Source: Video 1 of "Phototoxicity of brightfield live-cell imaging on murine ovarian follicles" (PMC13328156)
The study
The authors isolate primary and secondary follicles from the ovaries of 4-week-old B6/N mice with collagenase, culture them on porous PTFE membrane inserts, and ask whether brightfield time-lapse can be used to follow them and whether the repeated light affects their growth, shape and viability. A control group sits in the same microscope chamber, outside the light beam.

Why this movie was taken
It is part of the test of whether time-lapse imaging can follow the behaviour of living follicles in a culture insert. It shows two follicles from the imaged, light-exposed group, after 48 h of culture and a medium change. The image is brightfield, grey scale, with no stain or fluorescent marker; a single panel, 10x objective. The follicles are kept at 37 °C and 5% CO2 in medium containing FSH. One image was taken every 15 min for 24 h (97 frames). Scale bar 100 µm.

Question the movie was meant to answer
What do two neighbouring follicles do over a day in culture, in position, size, shape and any interaction with each other?

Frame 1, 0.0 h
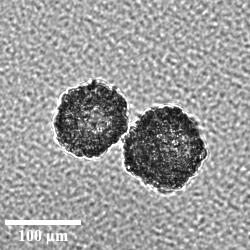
Each follicle is a single oocyte wrapped in granulosa cells, with a basement membrane around them and, from the secondary stage, theca precursors outside it. In other work, granulosa cells feed the oocyte through gap junctions, the oocyte returns GDF9 and BMP15 that drive their proliferation, and FSH acts on granulosa receptors to support growth. Follicles do not crawl as units, but their outer cells can spread, adhere and pull, so isolated neighbours may join. The movie asks whether these two grow, move, reshape or interact over a day under repeated light.

After 48 h in culture both follicles remain compact and rounded, about 95–100 µm and 105 µm across, which fits small secondary follicles with probably more than one granulosa layer. Their dense, light-scattering cell mass hides the oocyte; the paler centre of the smaller follicle may mark where it lies, but no oocyte outline or nucleus can be made out. Their edges are scalloped by individual surface cells, probably granulosa or leftover theca-stromal cells, and no cells have spread onto the membrane. The two follicles already touch, or nearly touch, at one narrow point, each keeping its own boundary, so whether they adhere is still open. Brightfield alone cannot confirm viability.

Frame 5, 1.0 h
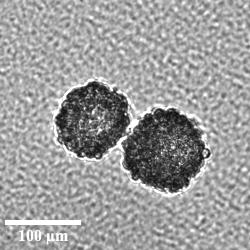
The surface cells of both follicles are moving and rounding while the follicles themselves neither grow nor travel appreciably. On the larger follicle, opposite its neighbour, a body about 10 µm across already half stands out at 0.0 h, comes out a further 3 µm or so within the first half hour, and then holds as a clear sphere at a narrow base. Its size suits a loosely attached granulosa or theca-stromal cell being squeezed out, or a large bleb pushed out by cortical contraction. One such body does not indicate a dying follicle or light damage. A small knob on the smaller follicle is harder to make out by 1.0 h, and both outlines look more beaded, though focus may contribute to both.

Where the follicles meet, their facing edges now lie close over a slightly longer stretch. The whole field, membrane included, drifts about 2 µm in this hour, and against the membrane the distance between the follicles does not change. Surface cells may be starting to adhere, but a boundary still separates the two, so chance apposition would explain it equally well. Diameters are unchanged within measurement error, as expected for one hour.

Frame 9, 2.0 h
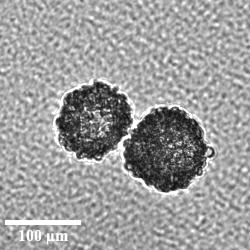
The larger follicle keeps pushing out its surface body, which moves about 5 µm further from the edge, mostly between roughly 1.2 and 1.8 h, and is still held at its base at 2.0 h. Ordinary contractile blebs in other cells swell and retract within minutes, so two hours of persistence makes a cycling bleb unlikely. A granulosa or theca-stromal cell being extruded as its neighbours close beneath it fits better, but the body's clear interior also suits a swollen, possibly dying cell or a bleb that cannot retract.

Elsewhere, surface cells on both follicles keep rounding and shifting, and the smaller follicle's rim becomes more notched, probably through changing cortical tension and cell adhesion. This turnover stays at the surface: both follicles keep their diameters and compact form.

The contact remains narrow, with a visible boundary and no steady widening since 1.0 h. The small displacement the two follicles have shared since the start is mostly drift of the whole field. Measured against the membrane, the distance between them stays the same, so there is no sign yet that they pull together or fuse.

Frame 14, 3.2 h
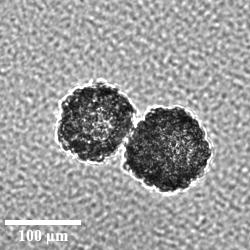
The larger follicle takes its surface body back. The body still stands clear of the edge until about 2.5 h, shortens by 2.8 h, is almost flush at 3.0 h and can no longer be told apart at 3.2 h, with no loose cell appearing nearby. This weakens my earlier preference for extrusion: a living surface cell pulled back in by renewed adhesion, or a long-lived bleb retracted by its actomyosin cortex, fits better. The follicle could instead have rolled slightly, carrying the body out of profile.

The two follicles now face each other along a somewhat longer, flatter stretch, roughly 20 µm, seen from about 2.8 h onward. The smaller follicle has shifted about 2 µm toward its neighbour, so surface cells may be adhering and spreading along the contact, though settling remains possible. A seam persists, so the follicles have not fused.

Pale patches inside the smaller follicle change from frame to frame, probably through cell rearrangement, slight rotation or focus. Neither follicle has clearly grown.

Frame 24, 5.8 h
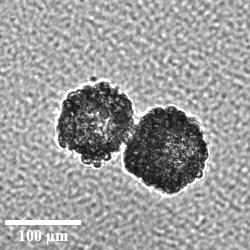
The smaller follicle is now loosening its outer cells on one flank. From about 4.5–5.0 h, several rounded bodies, each roughly 8–10 µm, bulge from its side away from the dark speck described below, and by 5.8 h they form a distinct cluster. Their size suits granulosa or theca-stromal cells losing adhesion and rounding up, though large blebs or early cell death remain possible.

A dark speck, about 6–7 µm across, stands free of the opposite margin from 4.2 h onward and barely moves. At 4.0 h a small knob sits on the follicle's edge at almost the same place, so the speck may be a cell or fragment left behind as the margin draws back a few micrometres, or debris stuck to the membrane and now uncovered.

The larger follicle loses a small surface body near the contact between 5.2 and 5.8 h, and that flank becomes smoother and straighter, probably through cortical tension or slight rolling.

Between the follicles, the bright gap stays open until about 5.5 h and then narrows at 5.8 h, when the contact spans about 25 µm. Adhesion is possible, but one closed moment does not establish it. A faint seam remains, so they have not fused, and neither follicle body has clearly grown.

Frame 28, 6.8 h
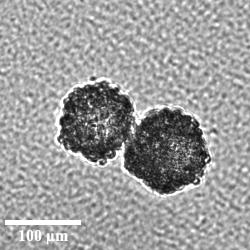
The larger follicle now seems to turn slightly, and the outer cells of both follicles stay attached rather than shedding. On the larger follicle, a surface body on the side away from its neighbour moves about 9 µm along the rim, and a second body that appeared by about 6.2 h shifts the same way. The rest of its rim and the grain inside it turn in that sense too, by roughly 7°, mostly between 6.2 and 6.8 h, which favours a brief roll of the whole follicle over crawling of single cells. Unequal traction by surface cells at the contact could drive it. The smaller follicle shows no measurable turn: its two remaining distinct bodies move 6–9 µm toward the contact as the third sinks back into the outline, so those cells probably shift on their own. The speck stays put, so it is probably stuck to the membrane rather than to the follicle.

The flattening cluster weakens my earlier reading of progressive loosening; reversible rounding or blebbing fits better. The cleft reopens at 6.0 h and then closes in part, leaving the contact no wider at 6.8 h than at 5.8 h, so adhesion is still incomplete. Neither follicle has measurably grown.

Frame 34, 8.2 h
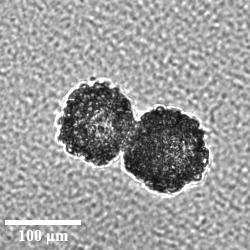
The two follicles now seem to be adhering across a broader face. The bright cleft between them breaks up from about 7.0–7.2 h and by 8.2 h is replaced by grey, speckled material, while the notch on the side where the smaller follicle's bodies stood fills in by roughly 10 µm, mostly before 7.5 h. The contact now spans about 40 µm. Surface cells of the two follicles are probably spreading over each other and making new, possibly cadherin-based junctions, though overlap of the two rounded bodies could hide a remaining gap. Because the cleft reopened before, the join may still be reversible, and the two cell masses remain distinct.

The smaller follicle's two bodies near the contact sink into its outline by about 7.5 h, with no loose cell seen, again favouring reversible rounding or blebbing. The larger follicle's bodies do not keep shifting together, so sustained rolling is less convincing. The smaller follicle's paler centre is clearer by 8.0–8.2 h, but no oocyte is outlined. Neither follicle has grown measurably.

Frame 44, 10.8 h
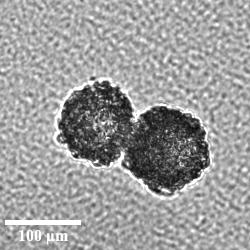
The follicles' join loosens once more, then holds for the rest of the interval. At 8.5 h and again at 9.0 h the seam pales and the bridged stretch shortens to roughly 25–30 µm, but by 9.5 h dark material spans about 40 µm again, and the seam stays bridged to 10.8 h without widening further. This is the longest uninterrupted closure so far, so surface cells of the two follicles have probably made stable junctions, although overlap could still mask a gap. From about 9 h the larger follicle's free side also draws in about 3 µm toward its neighbour, as expected if the new contact is being pulled tighter, though flattening against it would look the same. The notches on both sides remain deep: this looks like adhesion between two intact follicles, not merging.

Surface turnover continues. The larger follicle's body on its outer flank stays raised until about 10.0 h and has flattened by 10.8 h, while the smaller follicle pushes out a new body of about 10 µm on the side away from its neighbour. A bright slit opens under the larger follicle's free margin after 10.0 h, perhaps where a flattened theca-stromal cell is lifting or spreading, or fluid is collecting. Neither follicle has clearly grown.

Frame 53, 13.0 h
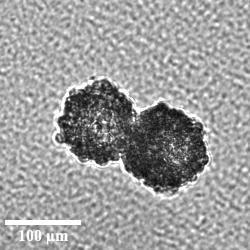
The follicles are strengthening their join: cells along the seam stay bridged throughout and the contact widens from about 40 to roughly 55–60 µm, mostly from about 12.0 h, as the notch beside the larger follicle's upper shoulder becomes shallower. With no reopening across its full width, stable adhesion is now the better reading, probably with surface cells spreading over the junction, though a few bright gaps near that notch and overlap of the rounded bodies leave its edge uncertain. The larger follicle's body also shifts another 2–3 µm toward its neighbour while the smaller one's far side stays put, so the two are pulled or flattened together as well as bridged.

The larger follicle changes shape too. Its rounded shoulder straightens into a flat side ending in a blunt peak, beginning around 11.5 h and persisting to 13.0 h. Actomyosin tension in surface cells anchored at the contact could produce this, as could a slight roll. The peak adds a few micrometres in one direction without widening the follicle, so this is reshaping, not demonstrable growth.

The slit under its free margin has largely closed, while the smaller follicle's outer body remains attached and stands out more distinctly, making brief blebbing unlikely.

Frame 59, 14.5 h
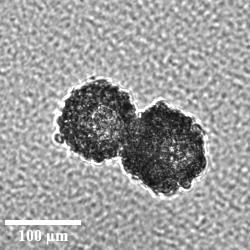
The joined follicles now hold a stable contact while the larger one rounds up cells on its free side. The seam stays bridged throughout and still spans about 55–60 µm, so spreading has reached a plateau. The bright gaps beside its upper notch shrink, mostly by about 14.0 h, probably as surface cells seal that edge. Both notches persist, so the follicles adhere without merging.

On the larger follicle, away from the contact, one body rounds out from about 13.5 h and a second from about 13.8–14.0 h. Each is roughly 10 µm across, and both remain attached at 14.5 h. Weakened adhesion or cortical contraction could produce this; early cell death cannot be excluded. The blunt peak persists, favouring sustained surface tension over a passing fluctuation.

The smaller follicle keeps its outer body and becomes smoother along its lower margin, perhaps by local compaction. At 14.5 h a curved line borders part of its pale centre, possibly the oocyte or zona edge, though refocusing could reveal it briefly. Neither follicle has grown measurably.

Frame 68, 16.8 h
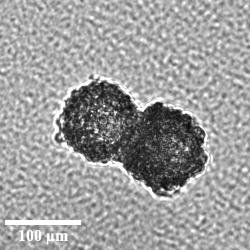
The follicles have resumed broadening their join: the contact grows from about 55–60 to roughly 70 µm, so the plateau I described at 14.5 h was only a pause. Most of the gain comes after 15.2 h. The lower notch fills first and is a shallow, smooth dip by 16.5 h; the upper notch follows, losing several micrometres of depth between 16.0 and 16.8 h. The pair barely shortens end to end, so surface granulosa or theca-stromal cells are probably spreading into the clefts. In other joining cell aggregates the neck likewise widens steadily, roughly as between viscous drops (PMC7387529). Each pale centre stays separate, and brightfield cannot show whether basement membranes still divide the follicles.

The larger follicle's two rounded bodies sink into its lower margin by about 15.2–15.5 h, favouring reversible rounding over cell death. A slit reopens there by 16.5 h, perhaps under a lifting flat cell, while a body on its outer flank stands out again from 16.0 h. Its blunt peak is lower and rounder, suggesting eased tension or slight rolling. The smaller follicle loses the curved line around its pale centre, weakening the oocyte-edge reading. Neither follicle has clearly grown.

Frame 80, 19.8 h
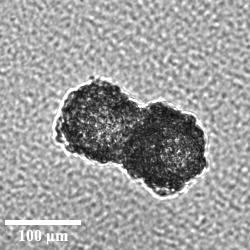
The follicles hold their contact near 70 µm for most of the interval and widen it only at the end, to about 75 µm at 19.8 h, by filling the clefts rather than moving closer: the pair's length and the distance between the two bodies stay the same. The lower notch remains distinct through about 18.2–18.8 h, then becomes a very shallow dip in the flank by 19.8 h. The smaller follicle's shoulder fills the upper notch mainly after 19.2 h. Surface cells are probably spreading along the junction while tension across both follicles smooths the concave neck.

Even so, a dark arc at 19.8 h follows the larger follicle's facing edge, suggesting that two organised cell masses abut or overlap rather than mix. The larger follicle's pale centre is also clearer from about 18.8 h, possibly marking its oocyte, though focus could contribute.

Surface remodelling continues: the larger follicle's outer-flank body has mostly sunk into the outline by 19.8 h, while the smaller follicle's outer bodies persist as a flatter cap separated by a pale cleft. Neither follicle has measurably grown.

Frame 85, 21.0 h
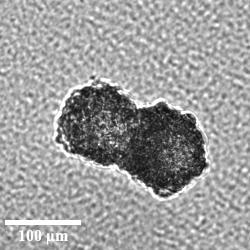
The joined follicles widen their contact only slightly and instead rework its edge. The contact settles at about 75–78 µm by 20.0–20.5 h and the pair keeps its length, but by 20.5 h the upper notch lies about 5 µm nearer the smaller follicle and is more angular, and it stays there through 21.0 h. The smaller follicle's shoulder now drops steeply into it, while the larger follicle's dense margin reaches it as a flat shelf. Surface cells from the larger follicle are probably spreading over their neighbour as the shoulder draws back, though a slight roll could also change the overlap.

The dark arc I used as evidence of a boundary at 19.8 h fades by 20.0–20.2 h, so it was weak support. The tonal step along the smaller follicle's facing edge, clearest from 20.5 h, still argues for two adjoining or overlapping masses.

The smaller follicle's outer cap lies flatter, with only its lower body distinct. The larger follicle's pale centre becomes more diffuse, again leaving its oocyte unconfirmed. Neither follicle has measurably grown.

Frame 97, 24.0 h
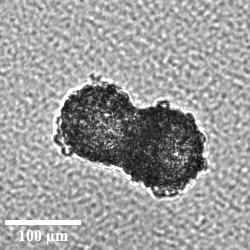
The joined follicles now hold their contact and rework only their surface. The join stays at about 75–80 µm and the pair keeps its length. The lower neck dips again around 23.5 h, then smooths by 24.0 h, so its tension still fluctuates.

Several surface cells round up but stay attached. On the larger follicle, the blunt peak already bulges as a rounded body at 21.2 h and is a clear ring by about 22.0 h. Dark bodies stand out on its outer flank around 21.8–22.2 h and partly sink back by 22.5 h, while the slit under its free lower margin swells into a rounded cap with bright gaps. The smaller follicle's outer cap separates into two bodies, the lower one a clear ring about 10–12 µm across by 23.5 h. Local loss of adhesion or cortical contraction could explain this; early cell death cannot be excluded.

A curved line briefly borders the smaller follicle's pale centre around 22.5 h, as at 14.5 h. Its return slightly revives the oocyte-edge reading, though focus could produce it.

Over the day, then, the follicles grow little and move only a few micrometres, mainly toward each other, but progress from touching to broad, probably adhesive contact. Their separate pale centres suggest two units persist; viability and fused basement membranes remain untested.

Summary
Each follicle is an oocyte enclosed by granulosa cells and a basement membrane, with theca-stromal cells sometimes outside. Here two compact follicles, about 95–100 and 105 µm across, start at a narrow touch (0.0 h) and end broadly joined. Their outer cells probably do this work by adhering, spreading and pulling, although brightfield shows neither junctions nor tension. The facing edges flatten by 3.2 h, and a bright cleft then opens and closes until about 9 h. From 9.5 h the seam stays bridged. The contact is about 40 µm wide from 9.5 to 10.8 h, 55–60 µm at 13.0–14.5 h, about 70 µm from 16.8 to 19.5 h, and 75–80 µm from 20 h on. Widening has two phases: between about 9 and 14 h the larger follicle's body draws some 5 µm toward its neighbour, and after that the side notches fill while the distance between the bodies stays fixed. Meanwhile surface cells or large blebs repeatedly round up and often sink back. Rounded bodies remain at the outer ends and on the larger follicle's shoulder at 24.0 h, and neither follicle clearly grows.

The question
The movie answers it partly. Position and shape are clear: measured against the membrane, the follicles move only a few micrometres, mainly toward each other (centres about 99 µm apart at first, 94 µm later), and two separate rounded outlines become one peanut-shaped outline with a smoothed neck (compare 0.0, 10.8, 16.8 and 24.0 h). Fitted to their free sides, the diameters go from about 98 to 100 µm and 105 to 107 µm, a change no larger than the surface bulges. The pair's projected area rises about 9% from 6 to 24 h, largely where the notches fill, which could be spreading and flattening as well as new cells. One focal plane cannot separate these. The interaction is a lasting, probably adhesive contact, supported by uninterrupted bridging after 9.5 h. Pale centres stay separate, so two units probably persist, but fusion of basement membranes cannot be judged. With one light-exposed pair and no control shown, viability and light effects remain unanswered.

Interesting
First, the approach stops at about 14 h while the neck keeps filling. Overlap of two rounded bodies by about 10 µm would give a contact of only some 45 µm, so the rest must be cells or matrix filling the clefts. Fusing cell spheroids also widen their necks, roughly as viscous drops do (PMC7387529); here stiff follicle cores or intact basement membranes may hold coalescence back, with only outer cells joining. The geometry is fairly sure, the cause is a guess. Laminin or collagen IV staining, labelling each follicle differently, and blocking cadherins or myosin II would test it.

Second, by 24.0 h the rounded bodies sit on the outer ends and the larger follicle's upper shoulder, while the lower neck flank is smooth. Surface tension along the neck may flatten cells there, or poorly adherent, dying cells may collect elsewhere; in another mouse follicle culture, granulosa cells with widespread surface blebs were among the damaged ones (PMC3033320). I am moderately sure of the pattern in this pair. Live membrane and caspase reporters, plus laser cuts at the neck, would separate these.

Third, the study's other recording shows a different fate: a single, smooth-edged follicle with a clear central ring pushes out a sphere roughly 40–45 µm across, probably its oocyte, within about an hour late in the recording. Nothing of that size leaves either follicle here; the bodies are about 10 µm, the size of single somatic cells. The pair's knobbly edge suggests loosened surface cells, which could also make it stickier toward a neighbour. Confidence is low with one example of each. Theca and basement-membrane staining, unexposed controls, coated inserts, EdU and viability dyes would test it.

